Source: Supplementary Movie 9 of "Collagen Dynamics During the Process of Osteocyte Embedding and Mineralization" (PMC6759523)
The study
The authors film living primary bone cells from the calvaria (skull bones) of 7 to 8 day old transgenic mice, grown in osteogenic medium in which they form mineralized bone nodules, to study collagen assembly and how cells become osteocytes embedded in matrix.

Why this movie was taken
To view collagen and osteocyte differentiation together. Left panel: GFP-tagged type I collagen (green) and tdTomato switched on by Dmp1-Cre (red), a lineage reporter for preosteocytes/osteocytes that also marks some late osteoblasts. Right panel: DIC of the same field. No treatment comparison. Widefield, 20x, one image every 30 min, best focus chosen from 5 planes, frames registered by translation; medium refreshed every 48 h. The printed clock runs from 3.0 to 6.3 days of culture (day 0 is the change to osteogenic medium at confluence). Scale bar 50 µm.

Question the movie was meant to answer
How do the collagen matrix and the tdTomato-positive cells change over this period, and how do they relate to each other in space and time?

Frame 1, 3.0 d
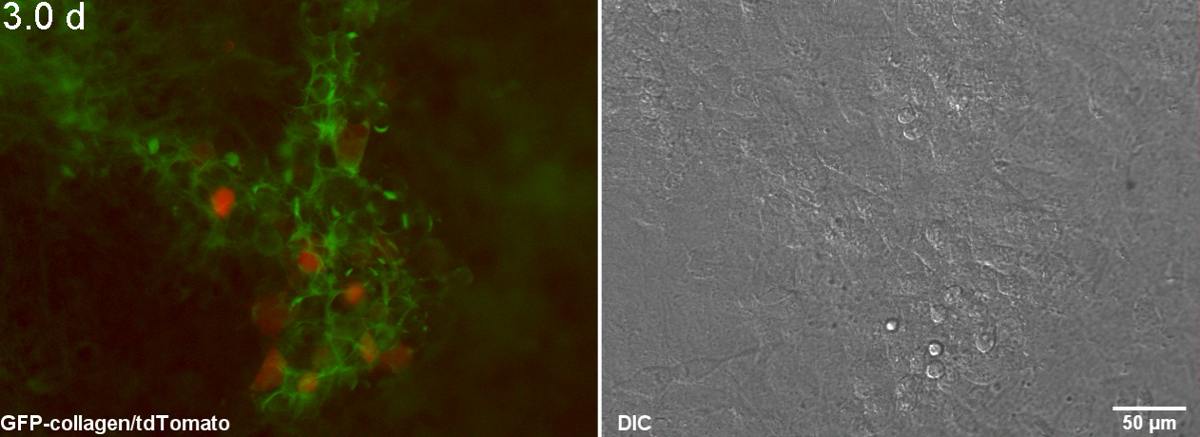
Osteoblasts from the skull vault are building bone matrix here, and a few have already started down the osteocyte path. Osteoblasts secrete type I procollagen, which is trimmed and assembled into fibrils outside the cell. Some of the cells then become surrounded by this matrix, switch on genes such as Dmp1, grow dendrites and end up in lacunae as the matrix mineralizes. GFP-collagen reports where collagen is made and deposited. tdTomato marks cells in which Dmp1-Cre has acted, and because recombination is permanent, it records lineage history rather than current Dmp1 activity. Filming both asks whether commitment precedes, accompanies or follows matrix assembly.

At day 3 the matrix is already patterned. Collagen forms a branching band whose strands wrap cell-sized, unlabelled spaces like a honeycomb, probably because fibrils are assembled around cell borders. Short, bright rods and crescents may be dense collagen bundles or procollagen still inside cells. Beyond the band, DIC shows a continuous cell layer with little GFP-collagen, so deposition is local. About ten tdTomato-positive cells, unequal in brightness, lie within or beside the band. They are mostly compact or polygonal, without clear dendrites, which suggests early commitment. Whether matrix encloses them cannot be judged from this widefield view.

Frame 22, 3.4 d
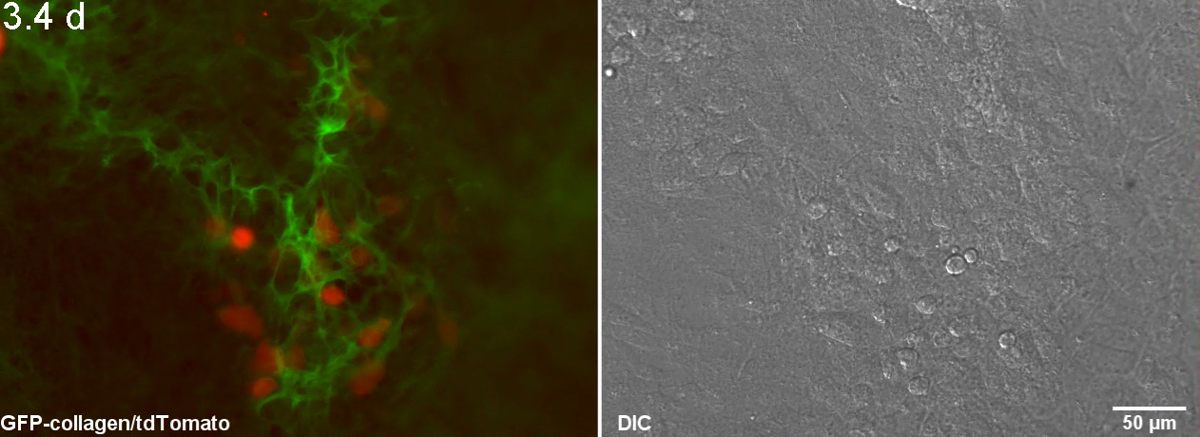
The osteoblasts are consolidating their matrix while the tdTomato-lineage cells stay mobile within it. Along the side arm, hazy GFP-collagen becomes a continuous mesh around cell-sized spaces, and strands in the central band thicken, probably through new fibril assembly plus cell traction that gathers fibrils into bundles; sharper focus may contribute. The bright junctions of the upper band hold their positions, so this scaffold persists as cells shift.

One bright tdTomato cell near the centre occupies a collagen-bordered space and moves from one side of it to the other, so matrix outlines it without pinning it. A dim cell fills a neighbouring oval space. More tdTomato cells are detectable than before, mostly dim, consistent with recent recombination and accumulating reporter, though cells entering focus could add to this. They remain compact or elongated, without clear dendrites.

The short rods vanish by about 3.3 d while the mesh persists, which argues against their being stable collagen bundles; procollagen-laden cells or loose fragments are likelier.

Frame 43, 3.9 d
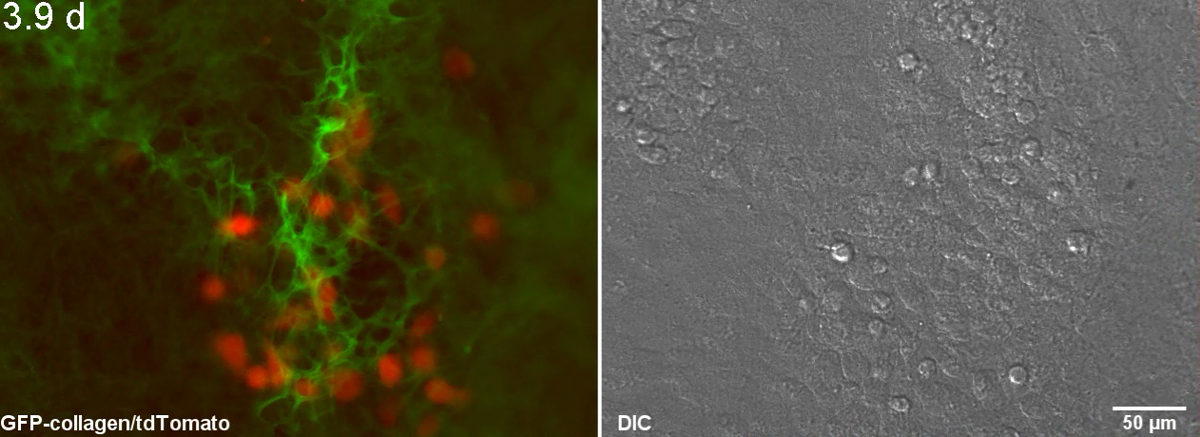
More cells of the Dmp1-Cre lineage now populate the collagen domain: about half as many again are detectable as at 3.4 d and roughly twice as many as at 3.0 d, most of them visible by 3.7 d. They gather mainly around the lower mesh, and others appear on its outer flank where GFP-collagen is sparse. The collagen framework was in place before most of them became visible, but the flank cells show that dense local GFP-collagen is not required. Recombination plus reporter build-up probably explains much of the rise, with migration and changing focus also possible; a further brightening from 3.8 d appears in both channels and in cell-free areas, so it is partly an imaging change.

The matrix is being remodelled rather than simply added to. Beside the central strand, several small collagen-bordered spaces open into one large gap while the surrounding strands persist. Cell traction probably pulls fibrils aside, though local degradation could contribute. The central bright cell changes from round to elongated and lies along the strand bordering this gap, while a neighbour above it becomes rounder and brighter.

Labelled cells still move at roughly 4 to 5 µm/h, and a very bright one shows itself at the field's far margin at 3.5 to 3.7 d and then leaves. DIC shows more rounded, crowded cells along the band, suggesting a thickening, multilayered nodule. No clear dendrites or secure embedding are visible.

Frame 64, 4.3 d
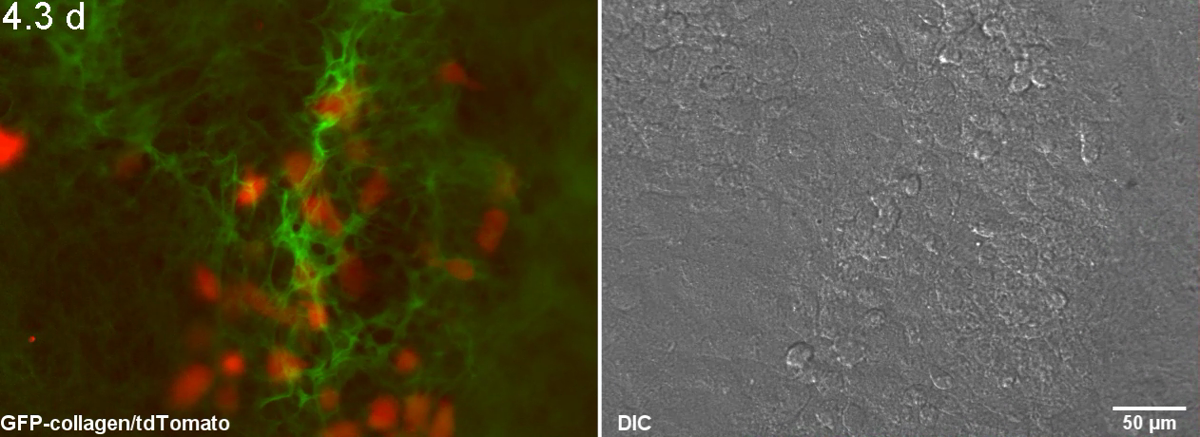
The tdTomato-lineage cells are now rearranging within a collagen scaffold that largely holds its shape, and their earlier rise in number levels off. A very bright, already labelled cell comes in at the edge of the field at about 4.2 d, so migration can redistribute this lineage, but it stays at the margin, far from the dense mesh.

Mobility differs between neighbours. The bright cell beside the side arm repeatedly changes shape and travels roughly 25 µm up to the mesh, where GFP-collagen strands now overlap it; it may be lying under or among fibrils, but widefield cannot separate these. The cell along the central strand shifts only slightly, perhaps held by adhesion or surrounding matrix. On the outer flank, a labelled cell drifts outward until about 4.1 d and then holds its place although little GFP-collagen surrounds it, so a cell can settle before dense matrix is visible around it. A dim cell moves into the upper part of the large gap from about 4.1 d, showing that this collagen-poor space can be occupied by a lineage cell after it opens.

DIC shows fewer rounded cells and more granular texture along the band, consistent with cell flattening or matrix build-up, though focus could contribute. Clear dendrites are still absent.

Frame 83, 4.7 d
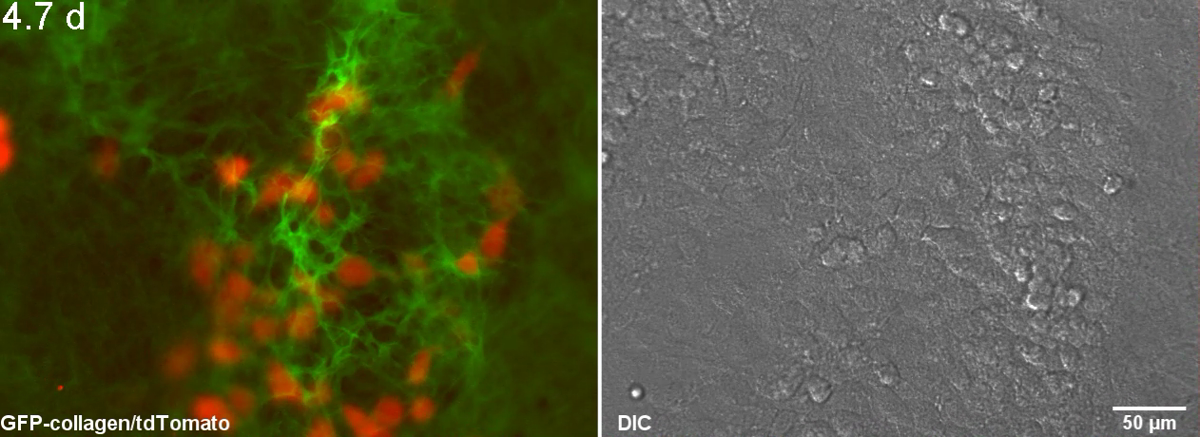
The matrix begins to spread outward here, and the Dmp1-Cre lineage is expanding again. GFP-collagen on the outer side, which had stayed low, roughly doubles above background from about 4.5 d, while the central honeycomb rises only slightly; a field-wide brightening at 4.5 d contributes, but the outer gain exceeds it. The new, finer mesh spreads around cell-sized spaces, and its brightest hub forms around a tdTomato-positive cell that had already stopped there. On this side, then, a labelled cell was in place before dense collagen appeared, and it may be one of the cells depositing it, although the movie does not show who secretes the fibrils.

On the collagen-poor inner flank, a dim tdTomato smear resolves into several distinct cells from about 4.5 d. Their gradual appearance suggests reporter build-up after recombination, though migration, rounding of already labelled cells or focus could contribute. A dim cell between the honeycomb and the large gap stays nearly in place, becoming brighter and more compact by 4.7 d.

The honeycomb keeps its openings while neighbouring cells rearrange: an elongated cell beside it moves up toward the strand junction, whereas one just below scarcely moves. Cells can therefore slip past a durable fibril network.

Rounded cells return in DIC from about 4.6 d, weakening my earlier inference of lasting flattening; shifting focus or transient rounding fits better. Clear dendrites remain absent.

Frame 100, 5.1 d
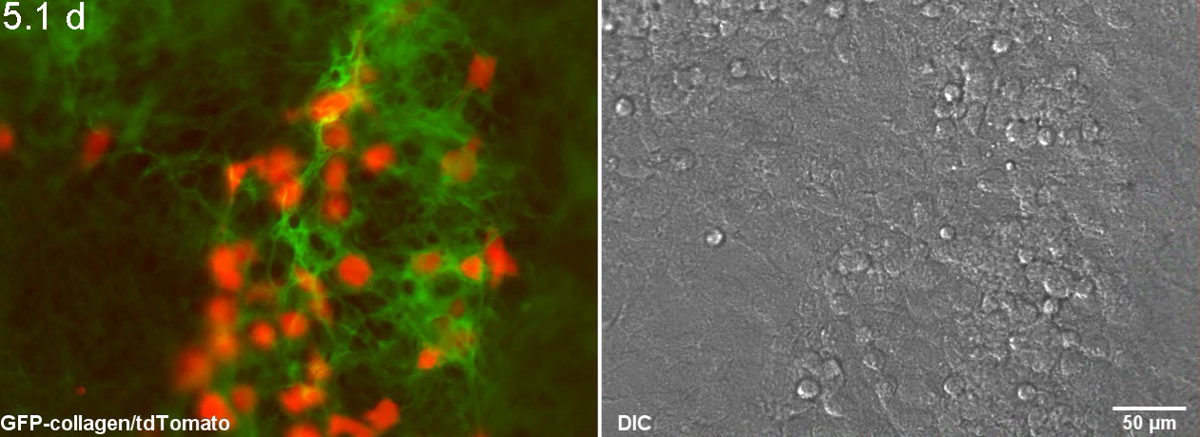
The collagen matrix is growing outward while the Dmp1-Cre lineage becomes brighter and more compact. In the outer mesh GFP-collagen nearly doubles above background between 4.7 and 5.1 d, whereas the honeycomb keeps both its openings and its signal, so new fibrils are probably being assembled mainly at the outer side, around labelled and unlabelled cells alike.

Most tdTomato cells brighten, but more than half of that rise arrives within about an hour at 4.8 d, just as diffuse background in the GFP channel falls across the whole field. A second field filmed on the same schedule brightens at the same moment. That step is therefore an imaging or medium effect; only the slower rise around it is a candidate for reporter build-up. It also makes dim cells easier to detect, so new recombination cannot be judged from it.

Many of these cells become compact. The cell beside the large gap broadens, then rounds up almost in place, and a small neighbour above the honeycomb elongates, rounds and settles in a collagen-bordered space. This could be early confinement, although collagen above or below them cannot be resolved. By contrast, outer-flank cells still stretch, contract and shift position. The side-arm cell tapers along a collagen strand, too little to call a dendrite.

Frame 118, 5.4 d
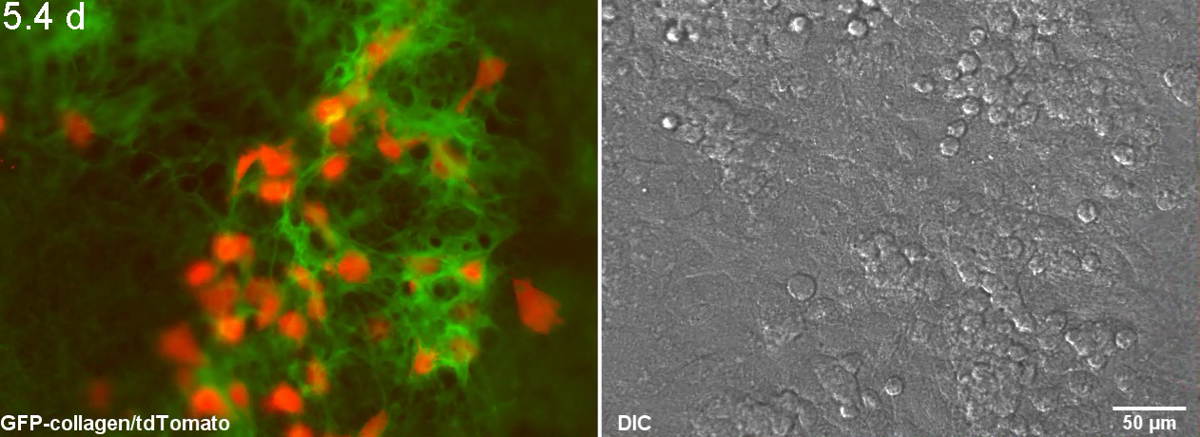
The Dmp1-Cre lineage is diverging in behaviour: some cells stay fixed in the collagen network while others, equally bright, remain motile. A strongly tdTomato-positive cell at the outer mesh edge becomes spindle-shaped from about 5.2 d, travels roughly 40 µm into GFP-collagen-poor territory, and spreads into a broad polygon. Its neighbours within the mesh and the round cell beside the large gap hardly move, so high reporter level does not predict arrest; local adhesion or matrix enclosure probably matters more.

The small cell above the honeycomb stays compact until about 5.4 d, then elongates and shifts along the honeycomb strands, so my suggestion of early confinement was premature there. The side-arm cell's taper lengthens along its collagen strand to about 20 µm, reaching the lineage cell below at 5.2 to 5.3 d, and is already shortening by 5.4 d, more like contact guidance of a transient protrusion than a dendrite. A fine projection appears beside the round gap cell, perhaps an early dendrite, but its ownership is unclear.

GFP-collagen rims around cell-sized spaces sharpen in the outer mesh as its signal continues to rise faster than in the honeycomb, consistent with continued fibril assembly, though focus may contribute. Many of these spaces lack tdTomato, so collagen surrounds them without visible Dmp1-Cre lineage cells. In one of them a tdTomato profile comes in against the wall from 5.4 d, perhaps a process or the edge of a small cell.

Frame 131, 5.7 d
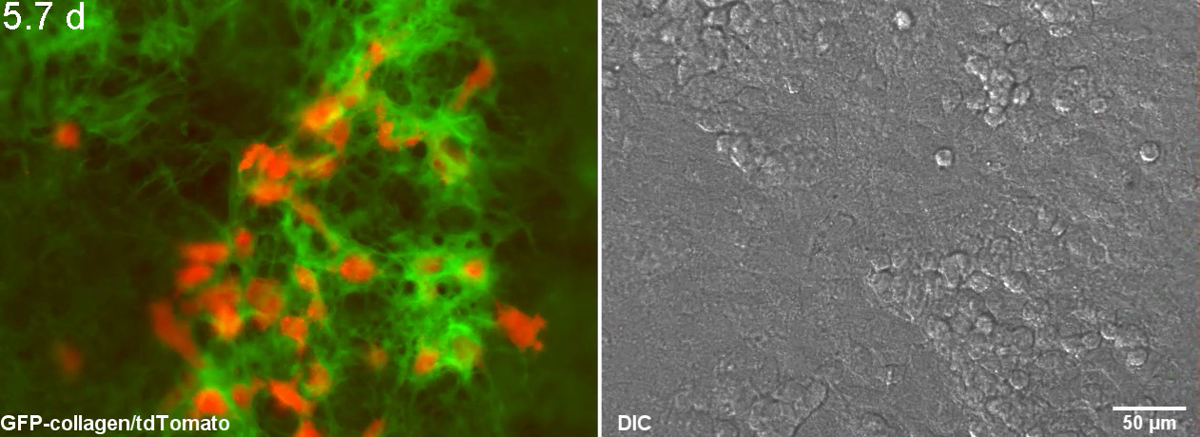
The Dmp1-Cre lineage is slowing, and something tdTomato-positive is probing small spaces inside the collagen. Labelled cells now move at about 2 µm/h on average, less than half their speed at the start. In the outer mesh, the profile pressed into one lacuna-like space pulls out between about 5.5 and 5.6 d, while a second tip pokes into a neighbouring space across some 12 µm of collagen, withdraws and lingers at its wall. Both tips are visible at once, so this is probably a process or a small, thin cell running within or beside the matrix; it is the best hint of a dendrite-like extension so far. Both spaces stay open after it leaves.

GFP-collagen brightens by roughly 15 to 25% in the honeycomb, the upper band and the outer mesh alike, fastest at 5.6 d. Because the rise is so general, it cannot by itself be read as matrix thickening around particular cells. The two tdTomato-positive cells in the outer mesh and the round gap cell nonetheless hold their positions within dense collagen, which fits progressive embedding, though overlying matrix would look the same in widefield.

The migrant on the outer flank stops travelling outward, extends a broad lobe back toward the mesh from about 5.6 d, then contracts into a ragged outline. On the inner flank, compact cells flatten and elongate, so rounding there was reversible. The side-arm cell's taper has withdrawn by 5.7 d. Ragged margins on several cells could be short protrusions or membrane blebbing; stable dendrites are not evident.

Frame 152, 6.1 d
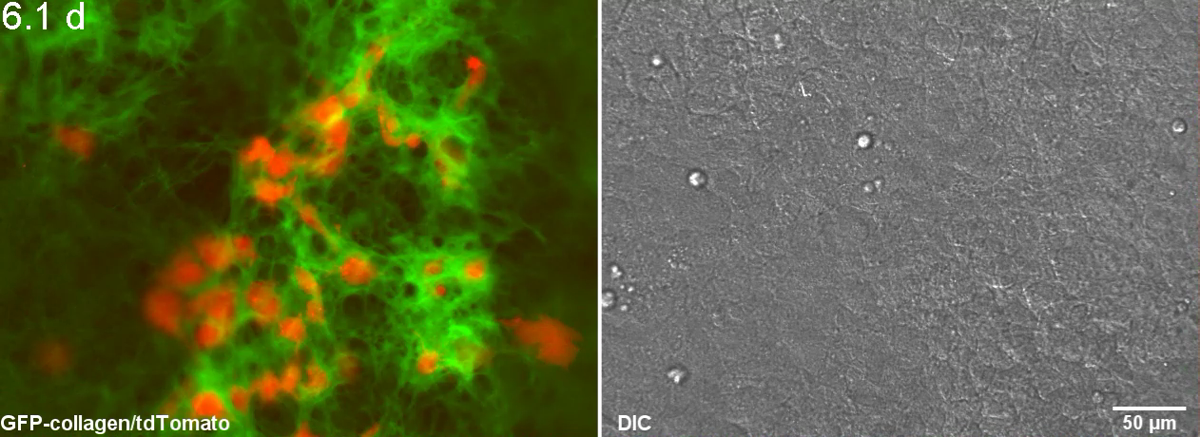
The Dmp1-Cre lineage is coming to rest, and location shows in what movement is left: cells inside the dense collagen mesh are nearly stationary, while those on the collagen-poor flanks keep reshaping, though more slowly than before. On the inner flank, one cell briefly extends a tapered tail at 5.8 d and retracts it, another withdraws its long tail after about 5.9 d, and a rounded cell body fills a dark gap at about 6.0 to 6.1 d. These cells end up broad and rounded, probably through loss of adhesion and cortical contraction; their softer outlines suggest they lie at a different depth from the mesh. The outer-flank migrant resumes outward movement, leaving a short process toward the matrix.

The honeycomb and outer mesh keep their architecture, and the round gap cell stays put. In the outer mesh, the tdTomato-positive tip that had been probing a small collagen-bordered space enters it again by 5.8 d and this time remains, so a process or small cell now occupies a lacuna-like site. The approach from the wall argues against simple reporter build-up there.

DIC loses its remaining rounded cells one cluster after another by about 5.9 d, and a second field filmed on the same schedule loses most of its own at about the same time. Cell flattening across the culture or a shift of focal plane could each explain this, and the movie does not decide between them. Stable dendrites remain unproven.

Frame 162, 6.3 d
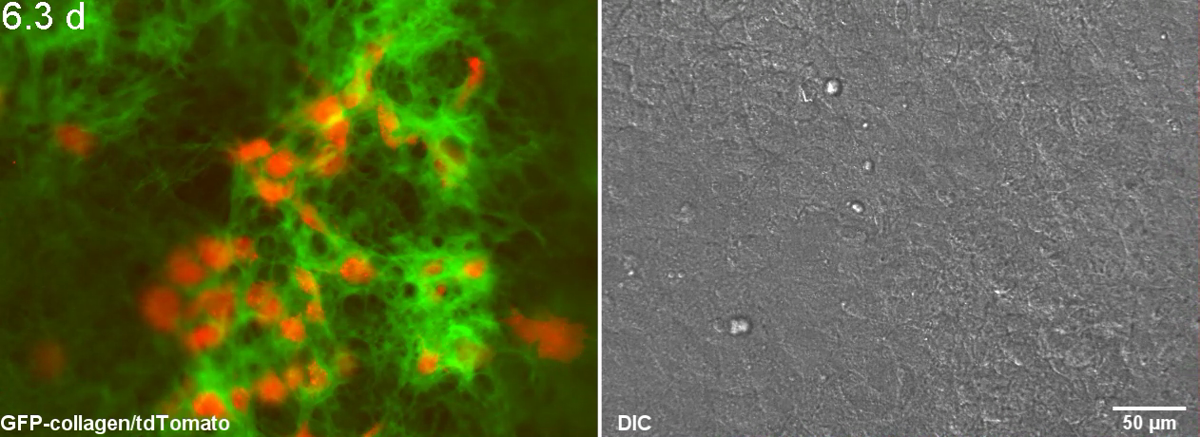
The system is close to a standstill over these few hours, with a stable collagen scaffold and settled Dmp1-Cre lineage cells that now move at under 1 µm/h. The honeycomb and outer mesh keep their openings. The round gap cell, the spindle along the central strand and the tdTomato spots in lacuna-like spaces all stay in place. The inner-flank cells also hold position, becoming rounder and more distinct from one another. This weakens my split by location, because cells outside the dense mesh are now just as quiet.

The clearest exception is a bright cell at the inner edge of the upper cluster, which changes from compact to elongated and points a short taper outward, probably a protrusion exploring the sparse fibres there. The outer-flank migrant changes only its outline.

Across the movie, labelled cells slowed steadily from about 5 µm/h. In the centre, patterned collagen preceded most visible tdTomato cells; on the outer side, labelled cells were present about half a day before dense collagen. Slowing as the matrix grows fits gradual embedding, but cells on the collagen-poor flanks stopped too, and a second field slowed in parallel, so a culture-wide change such as maturation or altered conditions must share the explanation. Enclosure, stable dendrites and mineralization are not demonstrated here.

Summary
Osteoblasts secrete type I collagen that assembles into fibrils around cells, and some of their descendants become osteocytes within it. At 3.0 d a thin GFP-collagen honeycomb already outlined cell-sized spaces, with about ten tdTomato-positive cells in or beside it. By 3.7 to 3.9 d these cells had roughly doubled, probably mainly through recombination and reporter build-up; a very bright cell that appeared at the margin from 4.2 d had gone by 5.2 d without reaching the mesh. Meanwhile the matrix was remodelled: small spaces merged into a large gap, probably under cell traction, while neighbouring strands persisted. From about 4.5 d a finer mesh spread outward, its GFP-collagen rising roughly fourfold by 5.1 d while the honeycomb changed little. tdTomato also brightened, but much of that came in one step at 4.8 d shared with another field, so it is partly an imaging or medium effect. At 5.2 to 5.4 d a bright cell left the outer mesh while neighbours stayed. Labelled cells slowed throughout, from about 5 µm/h to under 1 µm/h by 6.3 d, when dense collagen bordered lacuna-like spaces. This fits progressive embedding, but I could not confirm enclosure, stable dendrites or mineralization.

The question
The movie answers this partly. Over time, collagen changes from a sparse honeycomb (3.0 d) to a broader, denser mesh (5.1 to 6.3 d), while tdTomato-positive cells become more numerous and progressively less motile. The order of the two depends on place: in the centre, collagen was there before most labelled cells became visible, but on the outer side labelled cells were present by 3.9 d and dense collagen followed from 4.5 d, with one hub forming around a labelled cell that had already stopped. Reporter delay hides when commitment occurred. In space, the two are associated without matching: labelled cells gather within and along the collagen domain, some occupy collagen-bordered spaces, and others lie on collagen-poor flanks. Widefield cannot show whether cells are enclosed, and neither order proves that matrix triggers differentiation or the reverse.

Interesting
1. Lineage label, matrix and motility separate. At 5.4 d one bright cell had left the mesh while equally bright neighbours stayed, so Dmp1-Cre history does not by itself mean arrest; Dmp1-Cre also labels osteoblasts on bone surfaces in adult mice (PMC5282469). Yet by 6.3 d flank cells with little GFP-collagen around them were as still as those in the mesh, and a second field slowed similarly, so enclosure alone cannot explain the slowing. The behaviour is clear, the cause uncertain. Track cells in three dimensions with and without collagen assembly, then stain them for E11/podoplanin and sclerostin.

2. The densest collagen is not where labelled cells are most crowded. At 6.3 d the outer mesh holds few tdTomato cells and many unlabelled spaces, while large labelled cells crowd the inner flank. Unlabelled osteoblasts may deposit much of this matrix, although the hub around a settled labelled cell suggests that lineage cells could contribute. Confidence is moderate, because deposited collagen does not reveal its maker. Confocal imaging with a Col1a1 transcription reporter and a nuclear label would test it.

3. A tdTomato-positive profile withdrew from one lacuna-like space, probed its neighbour across about 12 µm of collagen (5.4 to 5.6 d), and settled there by 5.8 d. This could be an early dendrite or a small, thin cell. The movement is clear but its owner is not; confidence in a dendrite is low. Faster confocal imaging with a membrane label would show whether it joins a cell body.

